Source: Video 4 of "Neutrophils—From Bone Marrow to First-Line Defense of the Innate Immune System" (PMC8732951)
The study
The review covers how neutrophils (PMNs) migrate and which immune functions they perform. Its videos show in vitro chemotaxis experiments in which human PMNs are embedded in a 3D collagen matrix and exposed to a gradient of the bacterial peptide fMLP.

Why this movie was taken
It illustrates NETosis, the release of a neutrophil's DNA as extracellular traps. Here the matrix is type III collagen. Fluorescence is overlaid on a grey transmitted-light image. Red is dihydrorhodamine (DHR), reporting reactive oxygen species (ROS); blue is DAPI, a DNA dye used to assess NETosis. A related video uses green for anti-myeloperoxidase; whether that stain is present here is not stated. The direction of the gradient is not stated. Single panel; the magnification differs between the start (scale bar 200 µm) and the end (scale bar 50 µm). The printed clock (h:min:s) reads 0:00:36 in the first frame and 4:53:00 in the last; the frame interval is not stated.

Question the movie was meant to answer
How do cell movement, the red signal and the blue signal change over time, in which cells, and when?

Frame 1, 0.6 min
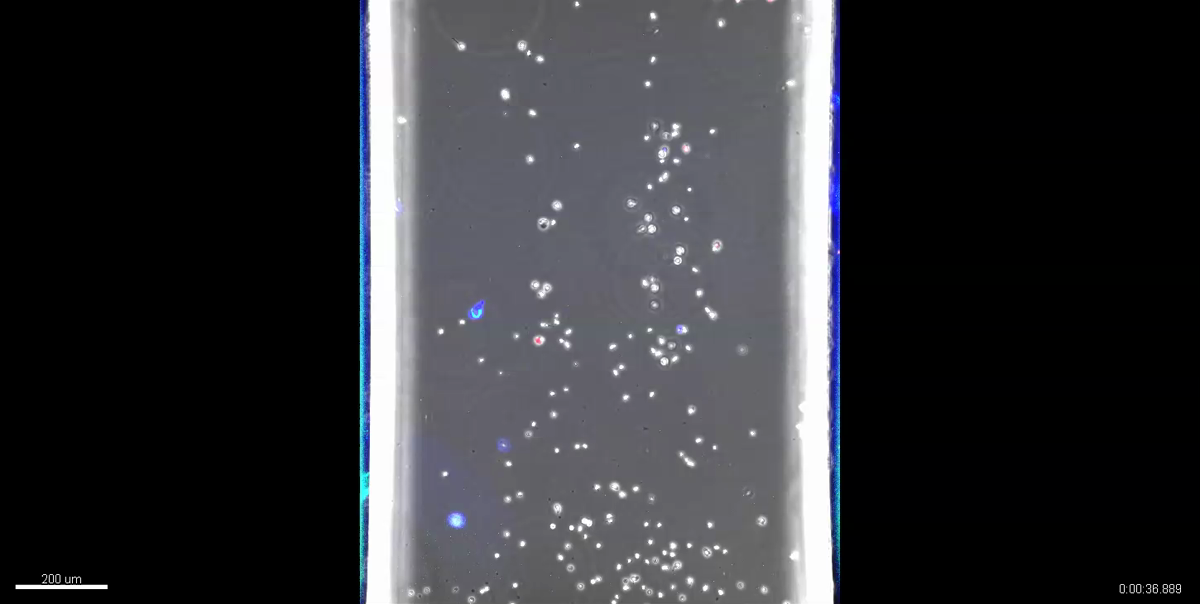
Human neutrophils sit in a channel filled with type III collagen, where they can crawl through the matrix as well as die in place. In other work, fMLP binds formyl peptide receptors, whose Gi signalling polarises actin and drives amoeboid migration. It can also help activate NADPH oxidase, whose ROS convert DHR to fluorescent rhodamine. In ROS-dependent NETosis, oxidants and granule proteases loosen the chromatin, the nuclear envelope breaks down, and DNA finally escapes through the ruptured membrane. DAPI enters intact cells poorly, so strong DAPI signal mainly reports permeable cells or exposed DNA. The experiment asks whether an oxidative burst precedes DNA exposure in individual cells, and when movement stops.

At 36 s the population is largely at baseline: most cells are compact, roughly round and without obvious DHR or DAPI signal. A few already carry DHR signal, so ROS production is uneven, perhaps because handling primed them. The two brightest DAPI-positive objects, one round and hazy and one elongated, are each wider than a single neutrophil; the elongated one spans more than 1,000 µm². Both also carry a third label, possibly anti-myeloperoxidase. They could be traps or clumps of broken cells formed during isolation or embedding; fMLP is unlikely to have caused them this soon. A few smaller cells are weakly DAPI-positive. The DAPI-channel glow along the channel walls is probably not cellular. One frame cannot show migration or the gradient's direction.

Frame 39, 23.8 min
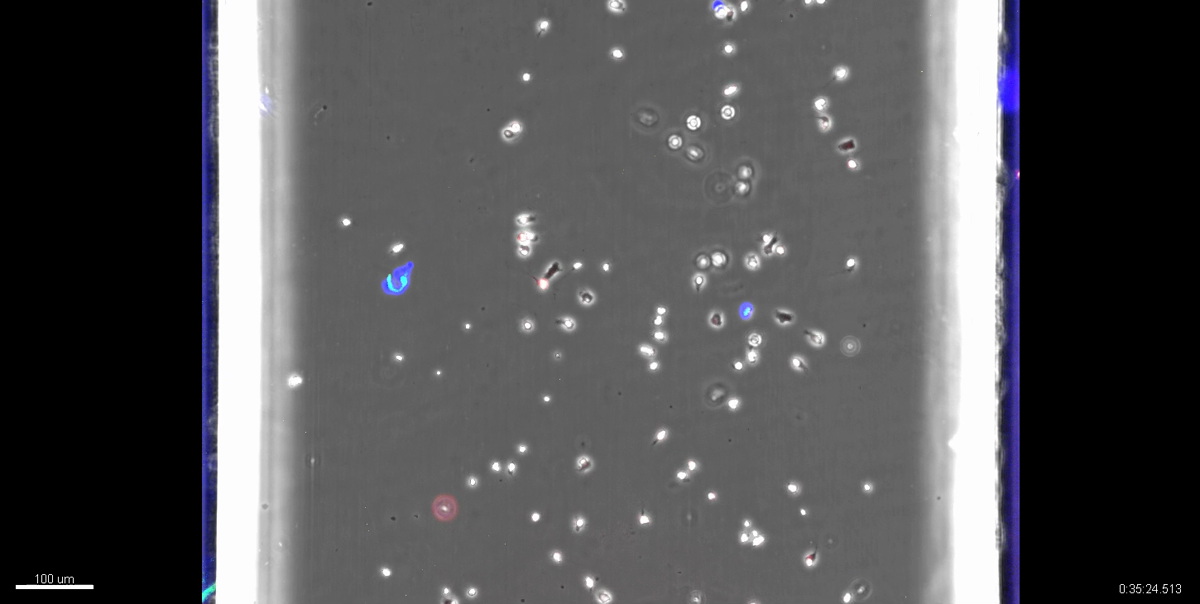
By 35 min on the printed clock, the neutrophils have already done much of their travelling and are activating unevenly. Around the two main clusters, more than half of the trackable cells shift over 12 µm in each 8 min of the first quarter hour, then about a third. They share no heading, so chemotaxis is not evident. Many stay rounded, while others become elongated or irregular and phase-dark, consistent with actin-driven polarisation and spreading. Several of the reshaped cells carry faint DHR signal, suggesting modest NADPH oxidase activity in cells that are not visibly DAPI-positive.

One stationary cell in the central-right cluster, weakly DAPI-positive at the start, gains DHR signal around 7–24 min. DHR then fades as DAPI brightens and its footprint grows from about 200 to 300 µm² by 27 min, when the third label appears over it. ROS, then swelling chromatin overlapped by what may be myeloperoxidase, would fit NETosis; necrosis with rhodamine leaking out remains possible.

The hazy DAPI-positive object and an out-of-focus disc near it instead gain DHR later, so a single order does not hold. A small cell at the far end of the right-hand column takes up DAPI by about 8 min, without clear DHR, and stays compact. The elongated object barely changes, so any DNA release there is over.

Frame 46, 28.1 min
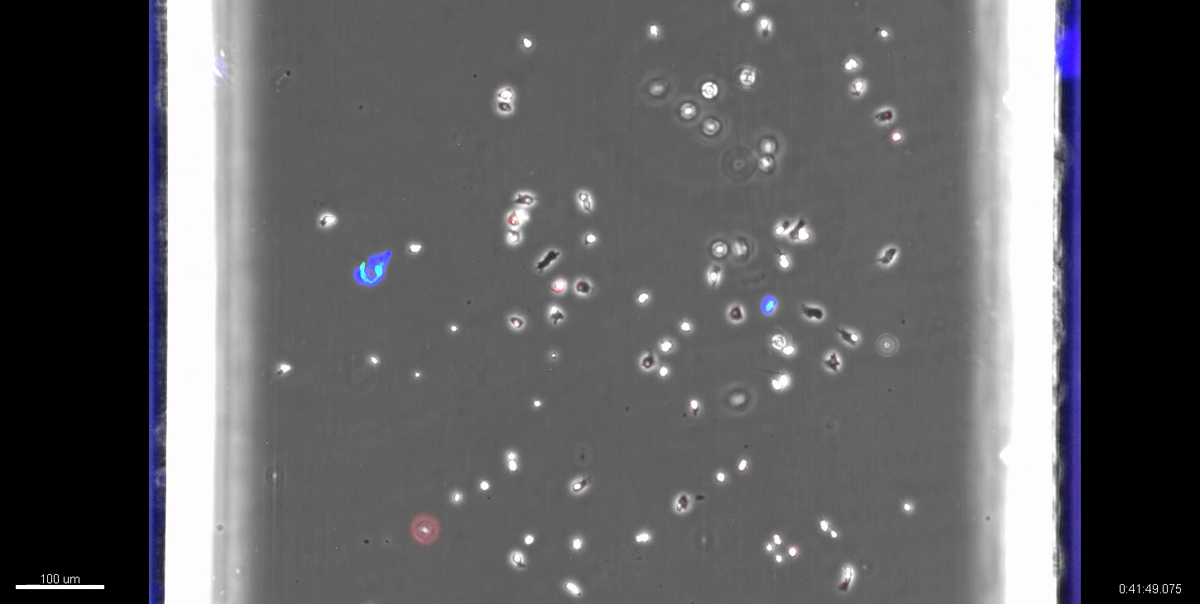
Neutrophil activation now shifts from travelling to flattening and DHR signal, without a wave of death. Only about a sixth of the cells around the clusters move more than 12 µm in these 8 min, roughly half the earlier share, while more become phase-dark. No new DAPI-positive cell appears between 35 and 42 min on the clock. One cell still crawls past the elongated DAPI-positive object, moving roughly 55 µm relative to it in about 6 min without becoming visibly DAPI-positive. That pace suits amoeboid migration. An isolated cell toward the near channel wall changes from compact and bright to irregular, with a phase-dark process, probably through actin-driven spreading or a shift in depth.

DHR signal stays weak and patchy. It appears in a newly irregular cell near the central-right DAPI-positive cell, but also in compact, rounded cells, so ROS production does not track one shape. Several phase-dark cells keep remodelling their edges while barely moving.

The central-right cell's core brightens because the third label, possibly anti-myeloperoxidase, strengthens over it; DAPI itself changes little and its outline does not expand beyond the zoom. Its chromatin seems swollen but still confined.

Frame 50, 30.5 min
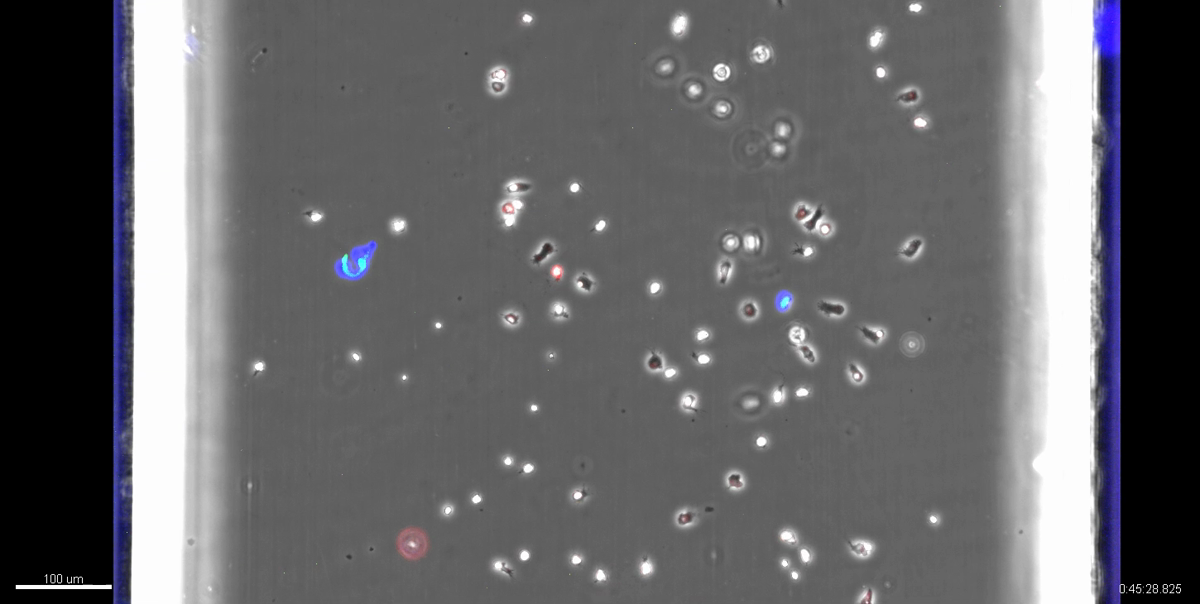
Most neutrophils are repolarising in place while a minority travel. In the central-right cluster, a multi-pointed cell with DHR signal draws into a broad body and narrow tail, shifts its body by roughly 10 µm within two minutes, then stays put. Nearby, a compact cell pushes out spiky, phase-dark protrusions in about a minute. This tempo suits actin extension and myosin contraction, perhaps with poor grip or confinement in the collagen. Below the cluster and beside the elongated DAPI-positive object, compact cells still shift 10–20 µm in under four minutes.

The outermost DHR-positive cell in an adjacent trio rounds up and flattens again. Its DHR signal weakens when it is phase-bright and returns when it spreads. Because oxidised rhodamine tends to persist, this probably reflects bright optics or changing depth masking the dye, not ROS switching off. A compact cell lower in the field also becomes phase-dark with visible DHR, so apparent DHR gain during spreading needs the same caution.

No new DAPI-positive cell appears, and the two existing ones in view do not expand beyond the zoom. Membrane permeabilisation and DNA release therefore remain rare at 45 min, while motility continues.

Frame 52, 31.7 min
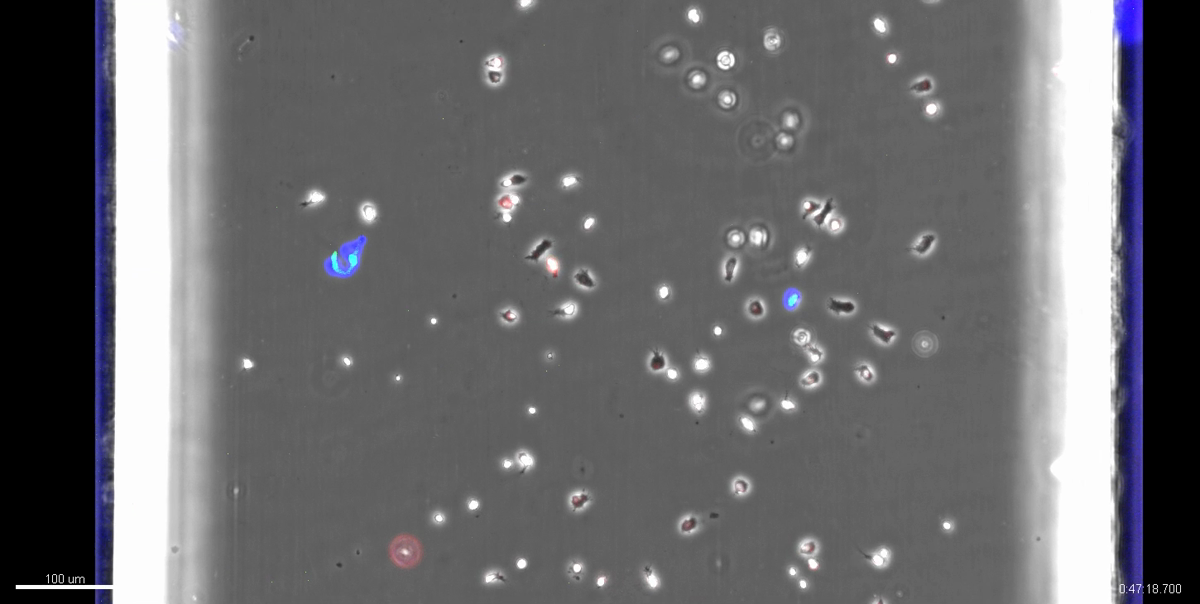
The neutrophils divide their labour between travelling and reshaping in place. Two phase-bright cells make sustained runs: one closes on the elongated DAPI-positive object, covering about 25 µm in under two minutes, while another below the central-right cluster moves roughly 30 µm relative to a nearby spread cell, faster in the second minute. That tempo fits amoeboid migration. Their headings are similar, but two cells cannot establish chemotaxis.

Other neutrophils remodel with little displacement. Toward the near wall, a cell with a spiky rear loses the phase-bright bulge at its opposite end and flattens there, probably by actin-driven spreading. Faint DHR signal becomes visible at that end, so optical unmasking remains as plausible as new ROS. A compact cell in the lower centre likewise spreads with visible DHR within about a minute.

DAPI signal neither appears in new cells nor spreads from existing ones. Movement and spreading therefore continue without detectable new permeabilisation.

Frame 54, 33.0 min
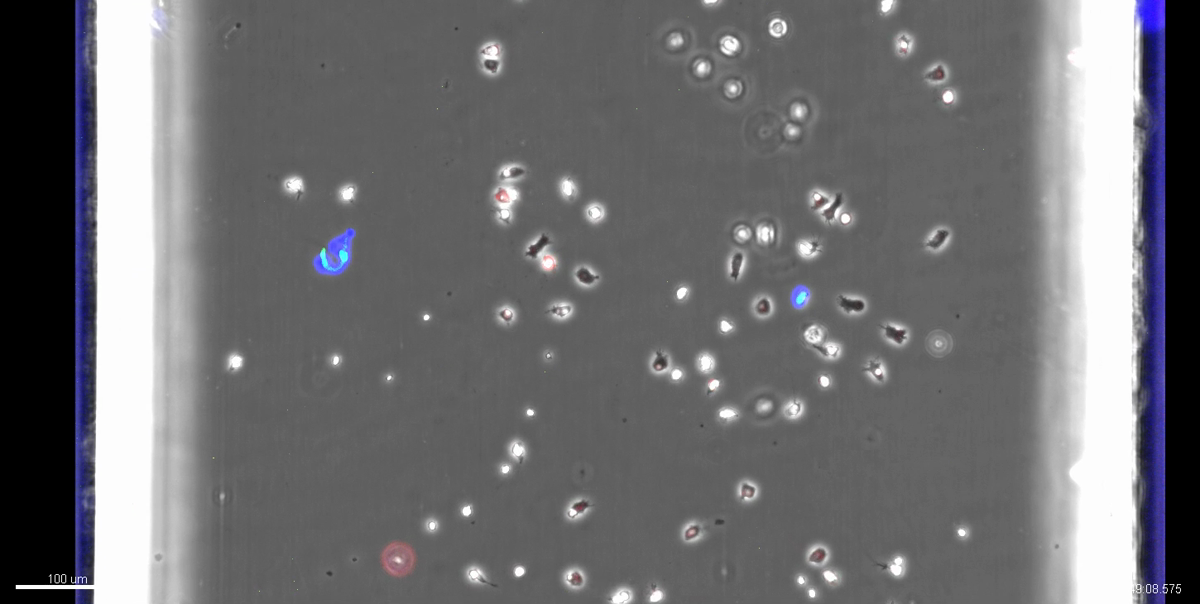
The neutrophils keep switching between crawling and remodelling, and their oxidative activity still does not lead to detectable death. The runner below the central-right cluster travels roughly 30 µm more, and a neighbour shifts about 20 µm, briefly spreading with visible DHR before compacting. Near the bottom, another cell advances with a thin process trailing behind it, probably a stretched uropod still gripping collagen. The cell that had closed on the elongated DAPI-positive object now veers past it, which weakens any idea that it was drawn there. Several runners share a rough heading, but others go elsewhere, so chemotaxis remains unproven.

Toward the near wall, a cell beside a spread, DHR-positive neighbour extends pointed protrusions without leaving its place, fitting actin-driven probing. A compact cell at the lower centre flattens as its DHR signal becomes clearer, where optical unmasking again competes with new ROS.

No further cell gains DAPI signal, and neither existing DAPI-positive object expands beyond the zoom.

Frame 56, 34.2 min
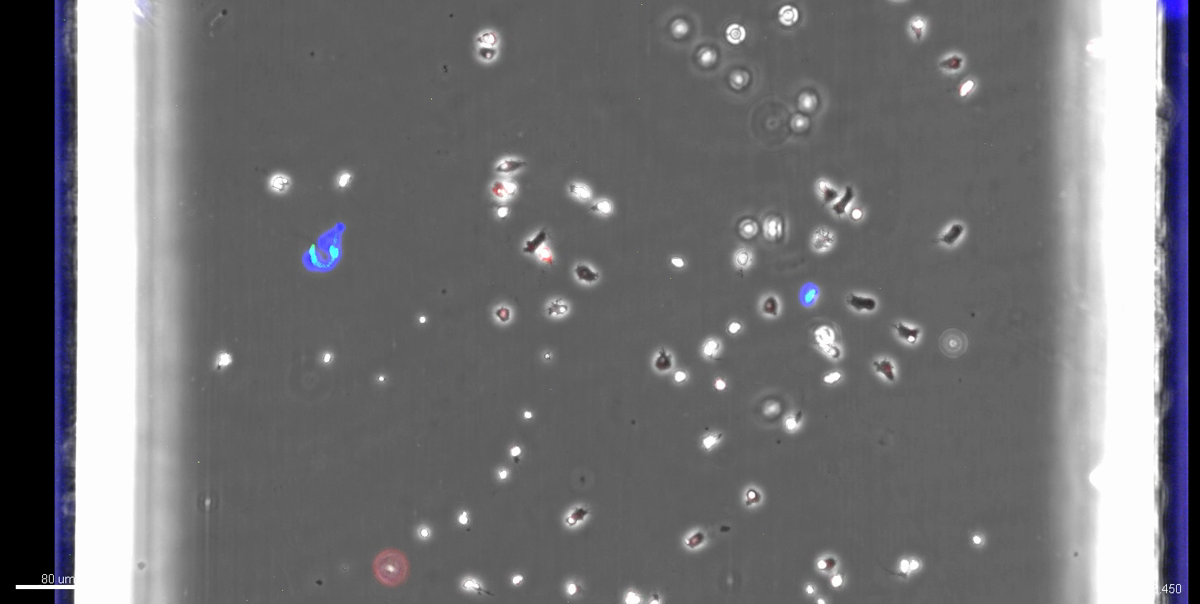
Neutrophils change shape abruptly here, within a single minute, and the same rounding can mean different things. Toward the near wall, the spiky cell loses its bright bulge and DHR becomes visible, while its spread neighbour later raises a bright bulge where its faint DHR becomes harder to see. This reciprocal change favours optical masking over rapid switching of ROS production, and reversible spreading.

In the central-right cluster, an elongated phase-dark cell that had earlier crawled into place becomes compact and phase-bright between 0:50 and 0:51 on the clock, drawing in its whole outline. Myosin contraction or loss of adhesion could do this, but so could the start of cell failure; the frames do not yet separate them. It shows no clear DHR or DAPI signal.

Crawling continues in differing directions. The cell below the cluster travels roughly 40 µm diagonally away from it, while another beside the cluster moves about as far on a nearly opposite heading, weakening the idea of a shared chemotactic heading. Near the bottom, a thin process is withdrawn as its cell compacts, consistent with uropod retraction.

DAPI remains confined to the same two objects, neither expanding beyond the zoom.

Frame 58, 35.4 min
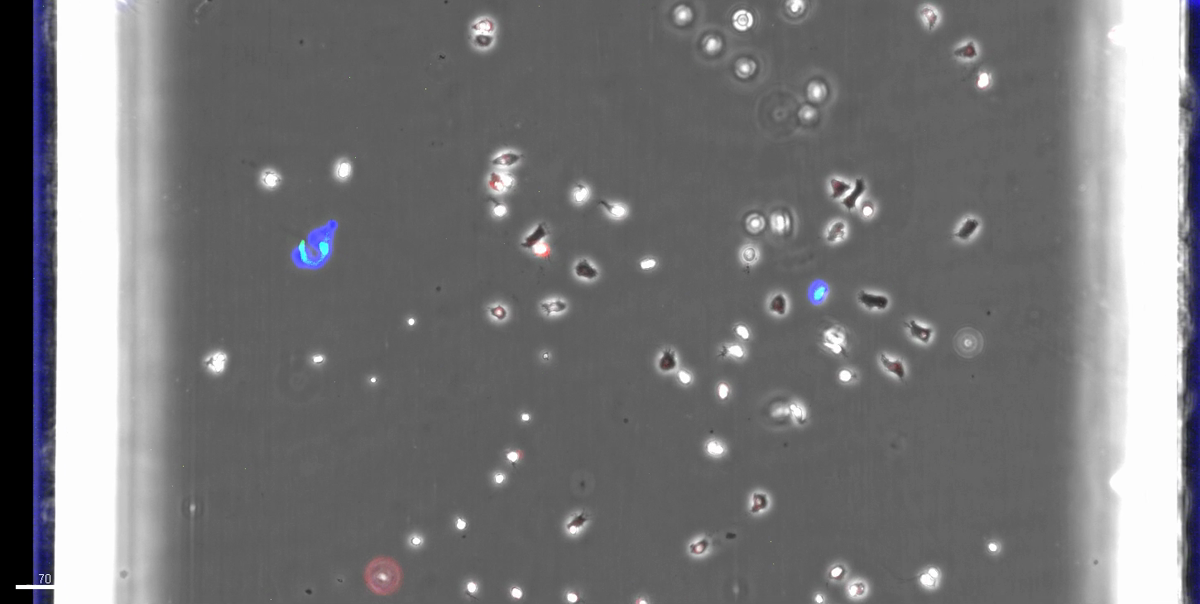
The neutrophils are still motile, with rapid shape cycling but no advance toward detectable DNA release. One compact cell between the two main clusters crawls roughly 30 µm toward the near wall in just under two minutes, a tempo fitting amoeboid migration. Below the central-right DAPI-positive cell, another moves about 10 µm in roughly the opposite direction with a thin trailing process, so a shared heading remains unsupported.

Elsewhere, reshaping outweighs travel. A cell close to the near wall spreads from a compact body into a broader, irregular one, while two granular-looking rounded cells flatten and elongate, probably through actin remodelling. The newly rounded cell of the central-right cluster does not spread again. In the upper right trio, one cell becomes phase-dark as DHR becomes visible. The spiky cell in the other cluster now shows clear DHR beside a phase-bright bulge, so optical masking is incomplete and local ROS product may contribute.

DAPI stays in the same two objects. The elongated one keeps its outline, and its dense U-shaped interior carries the third label with DAPI, favouring stable exposed chromatin over ongoing NET expansion.

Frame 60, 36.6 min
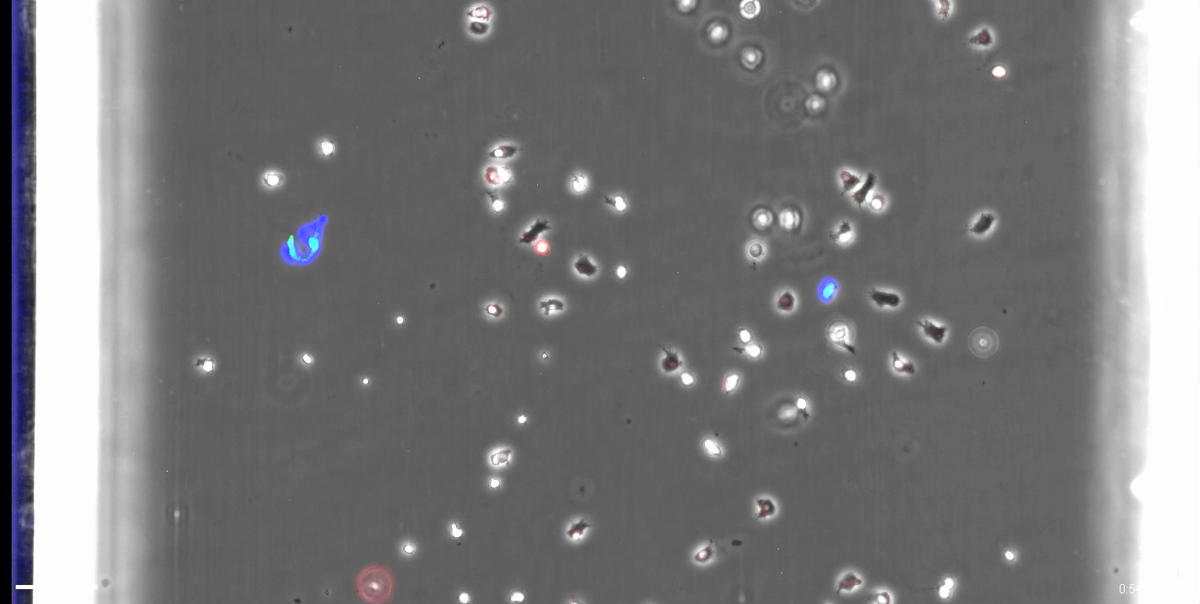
The neutrophils remain mostly plastic at about 54 min on the printed clock, but one is quietly failing. The cell of the central-right cluster that rounded up at 0:51 has stayed round and now pales, its bright body fading to a grey disc, as if refractile cytoplasm were being lost; DAPI is still absent, so its nucleus is not yet reached by the dye.

The compact cell between the two main clusters keeps its heading and crawls another 30 µm or so toward the near wall in just under two minutes, which suggests stable polarity. Of the two cells flanking the elongated DAPI-positive object, one moves roughly 15 µm closer while the other edges away, so this DNA still shows no consistent attraction.

Elsewhere, actin remodelling probably dominates. A small, phase-bright cell in the lower centre abruptly flattens into a broad, irregular one late in the interval. The cell nearest the wall narrows as a phase-dark protrusion develops on its wall-facing side. The spiky cell's DHR-bearing bulge becomes a rounder bead beside the dark body, perhaps a bleb or an overlapping neighbour.

Neither DAPI-positive object expands, and no new one appears.

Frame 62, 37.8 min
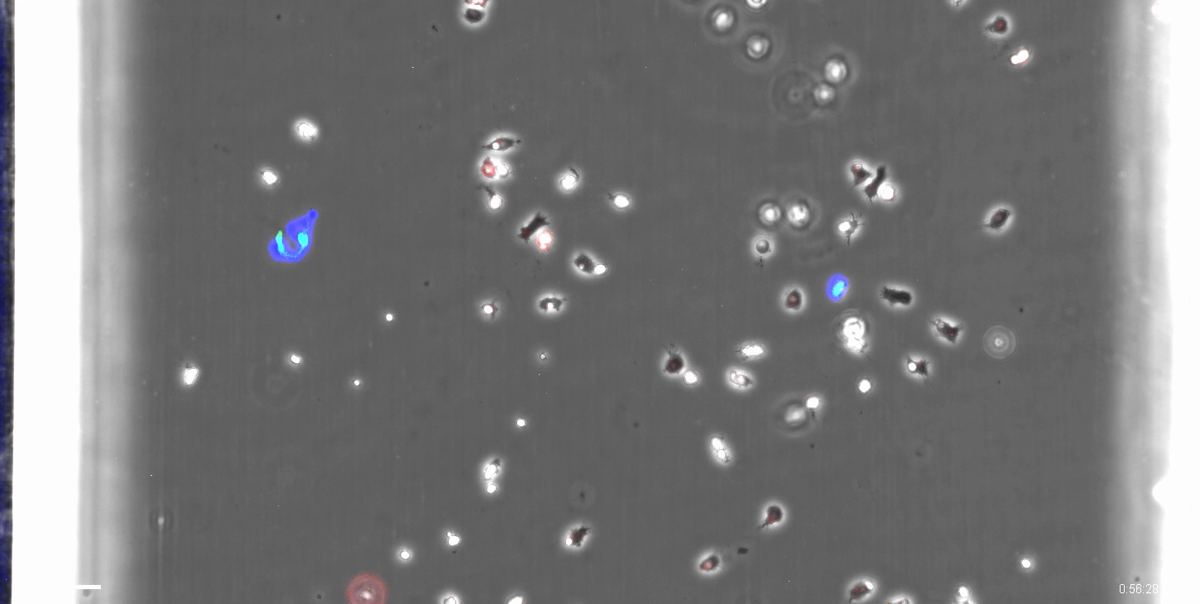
The neutrophils remain in a motile, shape-cycling state at about 56 min on the printed clock, with contact between cells now interrupting a persistent run. The compact cell that had been heading toward the near wall advances another 15–20 µm, mostly late in the interval, and comes to rest against an irregular, phase-dark neighbour. Whether it was attracted there or simply met an obstacle is unclear. The pair flanking the elongated DAPI-positive object again splits, one moving roughly 10 µm closer and the other a similar distance away, so this DNA still shows no consistent pull.

Elsewhere, a DHR-positive cell near the bottom extends a thin process within about a minute, probably a stretched uropod, while the cell nearest the wall loses its phase-dark protrusion and rounds up. The bead beside the spiky cell broadens into a granular body, favouring a separate neighbour over a bleb.

DAPI stays confined to the same two objects, neither expanding, so detectable permeabilisation still lags well behind motility and early DHR signal.

